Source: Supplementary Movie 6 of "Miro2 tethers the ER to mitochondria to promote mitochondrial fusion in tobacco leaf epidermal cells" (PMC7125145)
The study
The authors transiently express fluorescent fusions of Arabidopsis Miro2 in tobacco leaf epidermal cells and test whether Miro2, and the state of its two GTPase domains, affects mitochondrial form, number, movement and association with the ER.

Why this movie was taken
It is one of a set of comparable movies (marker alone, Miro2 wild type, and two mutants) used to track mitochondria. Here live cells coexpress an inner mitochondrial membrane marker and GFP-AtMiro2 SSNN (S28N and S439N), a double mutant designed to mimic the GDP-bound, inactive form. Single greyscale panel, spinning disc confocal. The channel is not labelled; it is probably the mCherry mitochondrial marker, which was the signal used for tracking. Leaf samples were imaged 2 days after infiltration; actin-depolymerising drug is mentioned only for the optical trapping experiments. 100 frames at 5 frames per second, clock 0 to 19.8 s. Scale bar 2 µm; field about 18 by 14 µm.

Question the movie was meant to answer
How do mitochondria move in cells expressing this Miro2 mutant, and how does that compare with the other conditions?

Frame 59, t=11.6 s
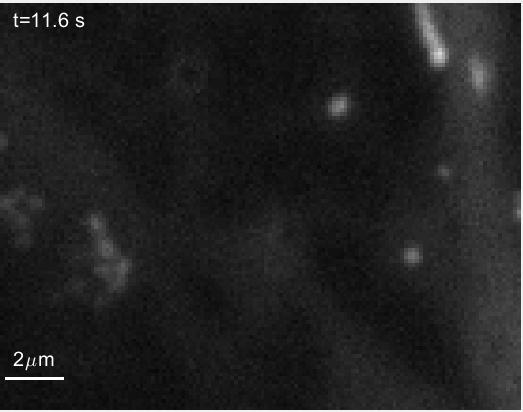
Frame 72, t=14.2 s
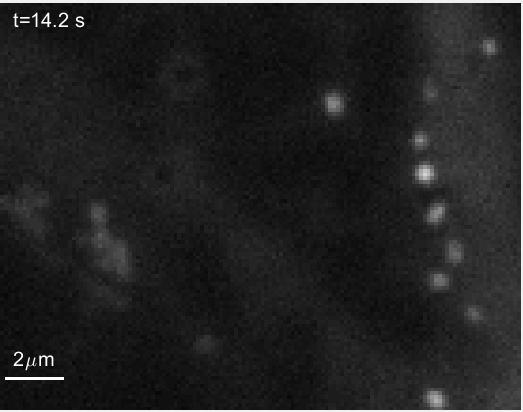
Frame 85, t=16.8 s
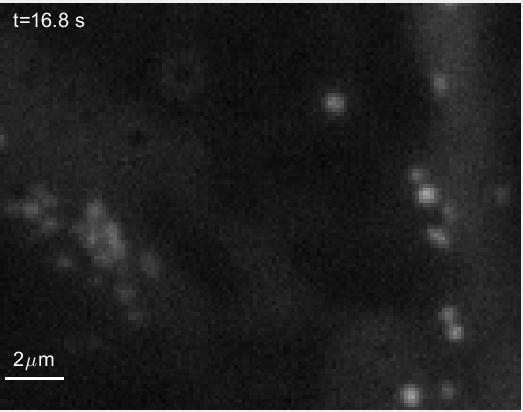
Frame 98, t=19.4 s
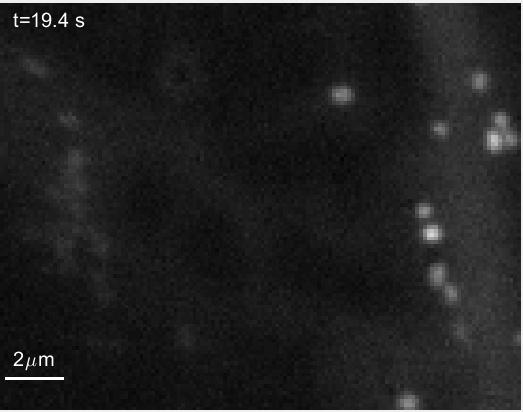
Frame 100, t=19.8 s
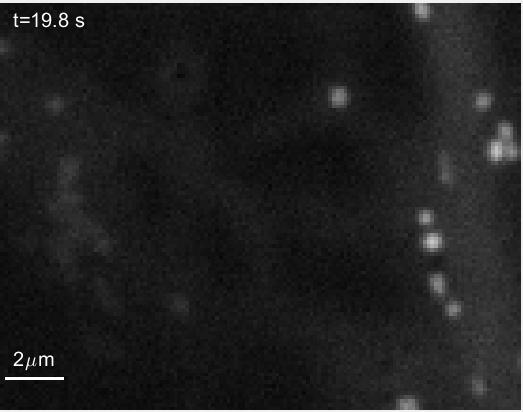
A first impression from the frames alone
A small dark body moves through the cytoplasmic haze with stops and starts, in the same general direction as the original route. Seen in frames: from about 13 s a compact spot darker than the surrounding haze, clearest in the close-ups at 15-18 s, shifts toward the side where earlier mitochondria left. It covers roughly 2.5-3 µm by about 17 s, pausing near 14.2-14.6 s and again after about 16.4 s. A faint dark spot near 11.8 s may be the same body. A camera or optical defect would stay put. Inference: it is an unlabelled organelle or vesicle (peroxisome, lipid droplet or small vacuole) excluding the diffuse signal. If so, the movie contains a non-mitochondrial tracer that the notes missed. It could show whether stop-and-go motion on this route belongs to mitochondria or to the cytoplasm as a whole, which the mitochondrial marker alone cannot do.

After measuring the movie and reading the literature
An unlabelled body moves through glowing plant cytoplasm
In one tobacco leaf cell, one dark spot about 0.4 µm wide really travels several micrometres through the faint glow of the cytoplasm, stopping and starting out of step with the mitochondria beside it, and it is most likely an ordinary organelle that was not labelled.

What cannot be tested comes first. No organelle marker, actin drug or raw second channel is available, so the identity of the body and what moves it remain inference. The observation is one body in one cell.

That body is real. In a tobacco leaf cell whose cytoplasm glows faintly with the mitochondrial marker, a spot about 0.4 µm wide and nearly as dark as the vacuole crosses the haze. It draws a line in a kymograph, and none of 200 time-shuffled controls came near its path score (6.73 against at most 4.49). A cruder whole-field search separated it only narrowly from its null (5.16 against 5.0), and in single frames other minima can be as deep, so the case rests on continuity. It can be followed from about 11.8 to 19.2 s over 6.3 µm net. The fast step at 12.2-12.6 s hangs on one faint frame. A fixed ring hardly shifts, excluding stage drift and camera defects.

Its motion is stop-and-go: about 1.5 µm/s, nearly still around 14.0-15.4 s, about 1 µm/s, still from 16.6 to 18.8 s, then off again. It was out of step with the one mitochondrial clump beside it in 4 of 5 intervals; in the other both were nearly still. One mitochondrion passed 0.9 µm away at 1.5-2.7 µm/s while the body stood still. That argues, for this place and time, against everything being carried along together. Depth and haze flow were not measured, and at the start the body sits on the border of an advancing haze patch, so early motion may be passive.

Moving dark bodies were found in 1 of 3 sister movies, the marker-alone cell. The wild-type Miro2 cell had one fixed spot and the KKVV cell none above noise. Such bodies therefore do not require the mutant; whether Miro2 affects them is untested. An ordinary unlabelled organelle is the simplest reading.

The paper passages and figures I read do not mention such bodies. Fig. 3b, apparently the same cell, shows small unremarked holes in the mCherry haze. One coincides by eye with a faint GFP spot, another does not, so a Miro2-bearing body is only a weak lead.

The nearest opened paper tracked inert particles in leaf cells and found the same mixture of movement and near-immobility, explained by local flow routes, which could account for this body too. Labelled organelles imaged together show similar speeds. The finding is sound but ordinary: one extra, unlabelled tracer in an existing movie.

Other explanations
1. Gap between haze patches or noise: about 4%. For: weak frame 63, equally deep single-frame minima, marginal whole-field score. Against: constant width, one track, path score far above 200 shuffles.
2. Camera or dust defect: under 1%; it moves 6 µm while the ring stays.
3. Tonoplast fold, vacuolar channel or thin spot in a strand: about 10%. For: core reaches vacuole level, starts at the strand border. Against: stays round and about 0.4 µm for 7 s inside broad haze.
4. Two bodies joined between 12.2 and 12.6 s: about 15%, affecting only the link before 12.6 s.
5. Passive carriage by the moving strand: about 50% for 11.6-13 s; less likely for 16.6-18.8 s, when a mitochondrion passed and the body stayed. Not tested by a flow map or in depth.
6. Body carrying GFP-Miro2 but no mCherry: about 7%, see novel case.

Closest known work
Nearest opened: PMC4591342 (passages read): inert mCherry-µNS bodies as tracers of streaming in N. benthamiana leaf cells, mostly about 0.5-1.5 µm/s or nearly immobile. Same: a non-mitochondrial tracer with moving and nearly immobile states. Differs: bright foreign bodies, many counted. It concludes organelles are largely carried passively and move when they enter local flow routes; that model can also explain a body standing still beside a passing mitochondrion.
PMC13012880 (passages read): Golgi, mitochondria and peroxisomes together in tobacco epidermis, mean 1.17, 0.84 and 0.77 µm/s, widely varied; this body's 0.74 µm/s does not tell the class.
PMC13680970 (passages read): tests direct, indirect and hydrodynamic models by speeding up or anchoring organelles; far stronger for the same question.
Abstract only: PMC10346980 (lipid droplets, pollen tube), PMC4713473 (Arabidopsis mitochondrial outer-membrane vesicles without matrix marker), PMC5870350 (animal Miro on peroxisomes).
Left as new: only that these particular movies contain an unlabelled moving body that can be tracked by its dark contrast (1 body). Searches for negatively contrasted organelles in plant cytosol gave no direct match.

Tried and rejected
First tracker lost the body at frame 62-64 because the step exceeded its search radius, and misread the scale bar because of a bright image border; replaced by linked-path tracking. Noise-gap and fixed-defect explanations rejected. Dependence on the mutant rejected on 1 marker-alone cell. Step-for-step movement with neighbouring mitochondria rejected in 4 of 5 intervals, with agreement in 1. Not done: flow map of the haze; numerical tracking of Movie 4's large hole with its adjoining mitochondria.

